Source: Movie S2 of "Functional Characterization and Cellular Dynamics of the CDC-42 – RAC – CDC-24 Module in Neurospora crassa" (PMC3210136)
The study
The authors examine two Rho-type GTPases, RAC and CDC-42, and the exchange factor CDC-24 in the filamentous fungus Neurospora crassa. They combine mutants, in vitro nucleotide exchange assays and live confocal imaging to ask what these proteins do in cell polarity and hyphal growth.

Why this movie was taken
It is part of the description of where each protein sits in mature growing hyphae. The strain lacks the native rac gene (Δrac) and expresses RAC tagged at its N-terminus with YFP, under the Aspergillus nidulans gpdA promoter. Yellow is YFP-RAC fluorescence; no other marker is described for this movie. Living hyphae were imaged by the inverted agar block method on a laser scanning confocal microscope with a 100x oil objective. There is a single panel showing one hypha with its tip to the right. Scale bar 10 µm. No clock is printed and the frame interval is not stated.

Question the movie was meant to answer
Where is YFP-RAC found in a mature hypha, and does its distribution change over time?

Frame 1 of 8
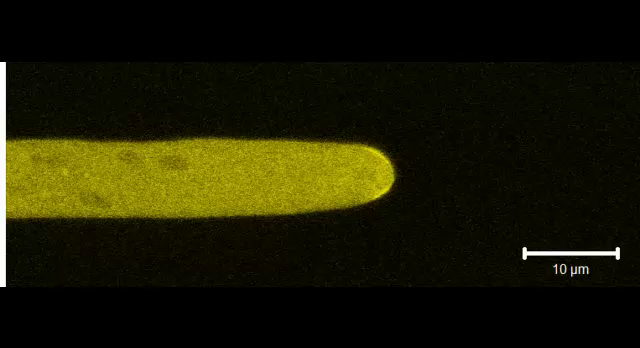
A Neurospora hypha grows only at its tip: secretory vesicles carrying membrane and wall-building enzymes are gathered at a vesicle cluster, the Spitzenkörper, and fuse with the apical dome. RAC is one of the Rho-type switches thought to tell the cell where that growth site is. Loaded with GTP by its exchange factor CDC-24, and held on membranes by a C-terminal lipid anchor, a Rac protein can direct actin and exocytosis; in its GDP form, it can be kept soluble in the cytosol by GDI-type chaperones. YFP-RAC reports total RAC, active or not, so position is the clue to where it is working.

At this moment the hypha is polarized, about 8 µm wide with a smoothly tapered tip, and RAC sits in two pools. Most fills the cytoplasm, perhaps inflated by the gpdA promoter. A thinner pool lines the plasma membrane of the dome, but unevenly: both shoulders stand above the cytosol, while the very pole hardly does, and the enrichment is gone within about 5 µm along the flanks. That suggests RAC is recruited or retained around the expanding surface, perhaps less at its centre. No distinct Spitzenkörper spot stands out. Oval organelles, probably nuclei or vacuoles, exclude RAC roughly 20 µm and more behind the tip. Whether the tip is extending, and whether this pattern persists, needs later frames.

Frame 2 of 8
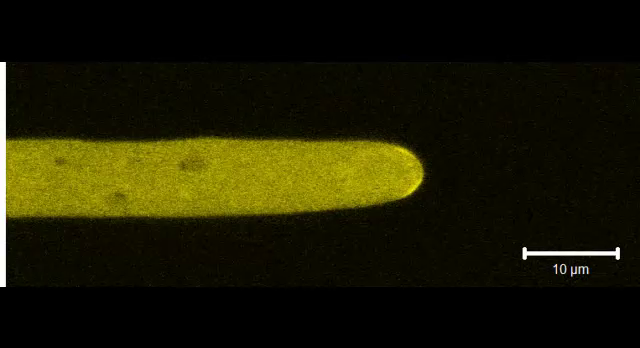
The hypha is extending by tip growth, and RAC travels with the growth site. The apex has advanced about 3 µm while the contours of the older flanks, including a shallow bulge well behind the tip, stayed in place, so new surface was added at the dome and the whole cell did not slide forward.

RAC again lines both shoulders of the new dome, with the pole between them no brighter than the cytosol, but the former dome membrane that has become flank has lost its enrichment. RAC is therefore not simply left behind as the wall forms. It is probably re-recruited around the apex, perhaps by local CDC-24 activity, and removed behind it by GDI extraction or endocytosis, although lateral diffusion could contribute.

The RAC-excluding organelles appear to have shifted roughly 1.5–2.5 µm tipward, if they are the same ones, consistent with the bulk cytoplasmic flow that fills a growing Neurospora apex. Without a frame interval, extension rate cannot be calculated.

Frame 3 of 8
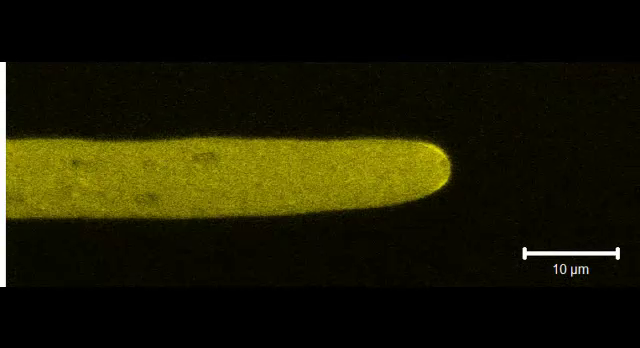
The apex keeps adding surface at a similar pace, another 3 µm per interval, and RAC keeps its place relative to the growing dome. For a third frame both shoulders are bright and the pole between them is not above the cytosol. Two arcs flanking a dimmer pole are what a confocal section through a RAC ring or collar around the apex would give. In the companion recording from this study YFP-CDC-42 is usually brightest at or near the pole, so the two GTPases may divide the dome, although CDC-42 is not labelled here. Since CDC-24 can activate both, RAC's position probably depends on additional cues, such as local GAPs or effectors.

The arcs are now unequal: the one along the straighter flank is brighter and longer, and the tip has begun to veer toward that same side. One coincidence cannot show that RAC steers.

In the cytoplasm, two RAC-excluding organelles moved about 1.5 µm tipward, while a third, if correctly matched, moved nearly 3 µm. Bulk flow alone need not give such unequal steps, so drag near the cortex or motor-driven transport may contribute.

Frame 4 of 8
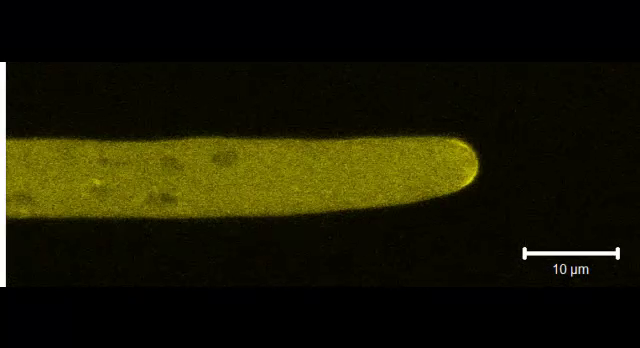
The hypha adds another 3 µm or so at its apex, and RAC again moves with the dome: the membrane that was the shoulder one interval ago is now flank and carries no enrichment. Two arcs with a weaker stretch between them persist, supporting a collar, but its balance has flipped. The arc on the more tapered side is now the brighter one, whereas one interval ago the opposite arc was. RAC recruitment probably fluctuates around the dome, as GTPase zones do in other polarized cells; a slight tilt of the collar or of the focal plane could look the same. The tip still veers toward the straighter side, now the dimmer one, so the earlier match between RAC and turning direction has not held.

The cytosolic signal has dropped by more than a tenth, along old and new cytoplasm alike, so bleaching or focus is likelier than a shift of RAC to the tip.

Three matched RAC-excluding organelles moved about 2 µm tipward, more uniformly than before. That favours bulk flow and weakens my case for motor-driven transport. They lag the apex slightly, so the organelle-free apical zone lengthens to about 27 µm. A small RAC-bright spot beside one organelle may be an endomembrane, but needs to recur.

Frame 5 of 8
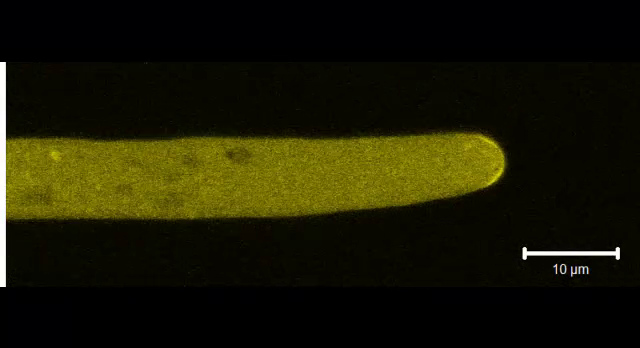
The apex extends nearly 3 µm again and the RAC collar evens out only a little: the arc on the more tapered side is still somewhat brighter than its partner, with the pole between them weaker than both. The imbalance has thus kept its direction for two frames after reversing once, which fits drifting fluctuation in RAC recruitment, or a slowly tilting section, better than a fixed asymmetry.

Meanwhile the tip keeps veering toward the straighter side, and the shoulder there now stands slightly proud of the older flank. RAC favoured that side when the veer began but has favoured the other for two frames since. Total RAC on a shoulder therefore does not consistently predict the turn. Direction may instead be set by where vesicles are delivered, perhaps through the Spitzenkörper, with RAC following the dome's geometry, but one small bend cannot prove that.

The leading RAC-excluding organelle advanced only about 1.5 µm, others, if matched correctly, roughly 2–2.5 µm, and one beside the tapered flank less than 1 µm. Uniform bulk flow is again less convincing. A RAC-bright spot lies farther back near the opposite flank; it may be a mobile endomembrane or simply a different structure.

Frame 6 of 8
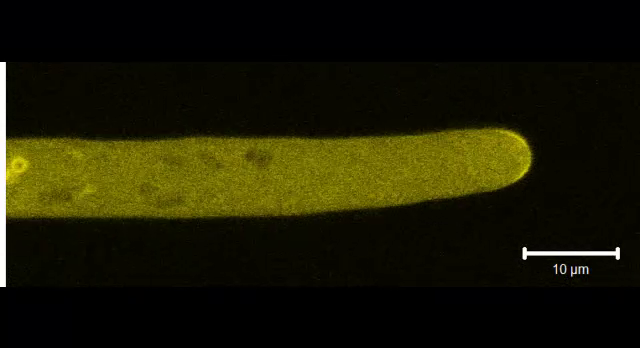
The most informative change is in the rear of the hypha, where RAC marks an internal membrane. A hollow, RAC-rimmed body roughly 1.5 µm across now sits at the trailing edge of view, with a bright patch beside it. The bright rim and dimmer centre suggest RAC on the surface of an organelle, probably a vacuole or large endosome. In yeast, Cdc42 and Rho1 act in vacuole fusion, and Rac1 is found on endosomes in other eukaryotes [PMC6646525], so this pool could be functional, but strong gpdA-driven expression could also load RAC onto endomembranes. It probably flowed into view. The small RAC-bright spot near the straighter flank recurs about 2.4 µm farther tipward, so it is probably a moving endomembrane too.

Several matched RAC-excluding organelles moved about 2–2.3 µm tipward, as bulk flow predicts. One beside the tapered flank barely moved, if it is the same one, so flow may be slowed or organelles held near the cortex.

At the apex, another 2.8 µm or so is added and the veer continues. The two RAC arcs are now about equally bright and still brighter than the pole, so the collar keeps its position even as growth direction shifts.

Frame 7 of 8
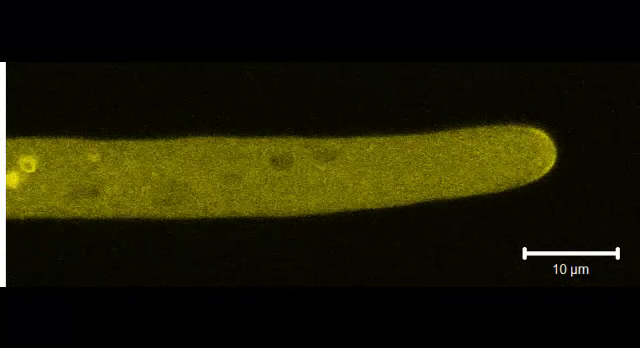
The endomembrane pool of RAC proves lasting: the RAC-rimmed body keeps its bright shell and dimmer centre for a second frame, now fully in view with a second bright body behind it. A persistent rim supports RAC on a vacuole or large endosome over a chance aggregate. If it is the same body, it advanced only about 1 µm, while the matched RAC-excluding organelles moved roughly 2.4–3 µm. So my earlier view that flow simply carried it in needs qualifying: it lags the stream, perhaps through tethering or drag against the cortex or cytoskeleton. The smaller RAC-bright spot is present for a third frame and advanced about 1.7 µm, also behind the stream.

Another RAC-excluding organelle appears ahead of the previous leader, about 25 µm behind the tip. It probably rose into the focal plane, so the organelle-free apical zone is less sharply bounded than I implied.

The apex adds about 2.7 µm and keeps veering the same way. RAC still marks both shoulders, slightly more softly, a difference too small to call weakened recruitment.

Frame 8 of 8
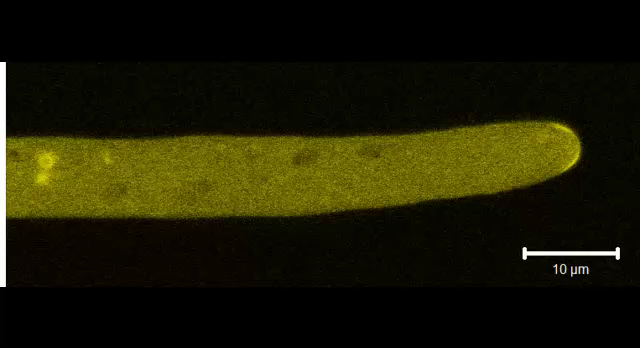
RAC's apical collar sharpens again: both shoulder arcs are crisp and nearly equal, with a clearly dimmer pole between them, so the softening in frame 7 was probably fluctuation or focus. The apex has added about 2.7 µm and still veers. The arcs sit around the dome much as they did before the bend, and the midpoint between them has not turned measurably with it. RAC therefore follows the growing dome, but this small bend gives no evidence that the collar steers it.

Most matched RAC-excluding organelles moved about 2.5–3.3 µm, consistent with bulk flow, but the leader, if the same, moved nearly 5 µm and gained on the apex. That makes motor transport plausible again, though mismatching remains possible. The former RAC-rimmed body now looks largely filled, with only a slightly dimmer core, perhaps because the section grazes its surface. It moved about 2 µm, its partner about 3 µm, so lagging is not a fixed property. The smaller RAC-bright spot, in its fourth frame, moved about 1.5 µm.

Across the movie, RAC holds three pools: cytosol, rear endomembranes and a collar maintained at the advancing dome.

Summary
This hypha grows by adding membrane and wall at its apical dome, and RAC stays concentrated around that growth zone as it moves. Between frames 1 and 8 the apex advances about 20 µm, slowing slightly from about 3 to 2.7 µm per interval, while the older flanks keep their contours. No clock is given, so I cannot state a rate. Membrane that leaves the dome loses its RAC enrichment. The protein is therefore probably recruited at the apex and removed, or diluted by diffusion, behind it.

In all eight frames the enrichment forms two shoulder arcs with a weaker pole, as a section through a collar would. The contrast is smallest in frames 6 and 7. The tip bends progressively to one side from frame 3 and RAC stays at the dome. RAC-excluding organelles mostly move tipward, consistent with bulk flow, although one near the flank seems to stall in frames 4–6. A small RAC-bright spot moves tipward through frames 5–8, and larger RAC-bright bodies appear at the rear from frame 6, one with a clear rim in frames 6 and 7.

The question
The movie answers this partly. YFP-RAC is found throughout the cytosol, on the plasma membrane of the apical shoulders (all frames) and, later, on rear endomembranes (clearest in frames 6–8). Its apical position is stable relative to the advancing tip, although the balance of the arcs changes: one side is brighter in frame 3, the other in frames 4 and 5, and they are nearly even in frames 6 and 8. The rear pool changes more, but bodies may simply have entered the field or focal plane. The cytosolic signal falls by about a quarter, mostly between frames 2 and 4 and along the whole hypha; bleaching or focus probably explains this, so the sharper collar later need not mean more RAC there.

A single optical section supports a collar without proving one. The movie cannot show which RAC is GTP-bound, how RAC is placed relative to CDC-42 or CDC-24 in the same tip, or whether gpdA-driven expression inflates the cytosolic and endomembrane pools. In the study's separate CDC-42 recording, that GTPase is usually brightest at or near the pole, where RAC is weakest.

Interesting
RAC outlines a hollow body about 1.5 µm across in frames 6 and 7. It could act on a vacuole or large endosome, for example in fusion, or be mislocalized by strong expression. I am fairly confident the rim is membrane, but unsure of its identity or function. Vacuolar and endosomal markers, native-promoter tagging and a lipid-anchor mutant would test this.

The brighter arc lay on the turning side as the bend began (frame 3), then on the opposite side (frames 4 and 5) while the bend continued. RAC might steer growth, follow vesicle delivery, or fluctuate independently; the amount of RAC does not consistently predict the turn. Confidence is low from one bend. Three-dimensional imaging with a Spitzenkörper marker, plus local optogenetic RAC activation, could show which leads.

RAC-excluding organelles stay more than 20 µm behind the apex, yet a leading one seems to gain on it in frame 8 and one by the flank hardly moves in frames 5–6. Flow may carry most of them, with motors or tethers adjusting position. Confidence is moderate for flow and low for motors, because matches are uncertain. Nuclear and vacuolar labels, faster imaging and microtubule disruption would separate these.

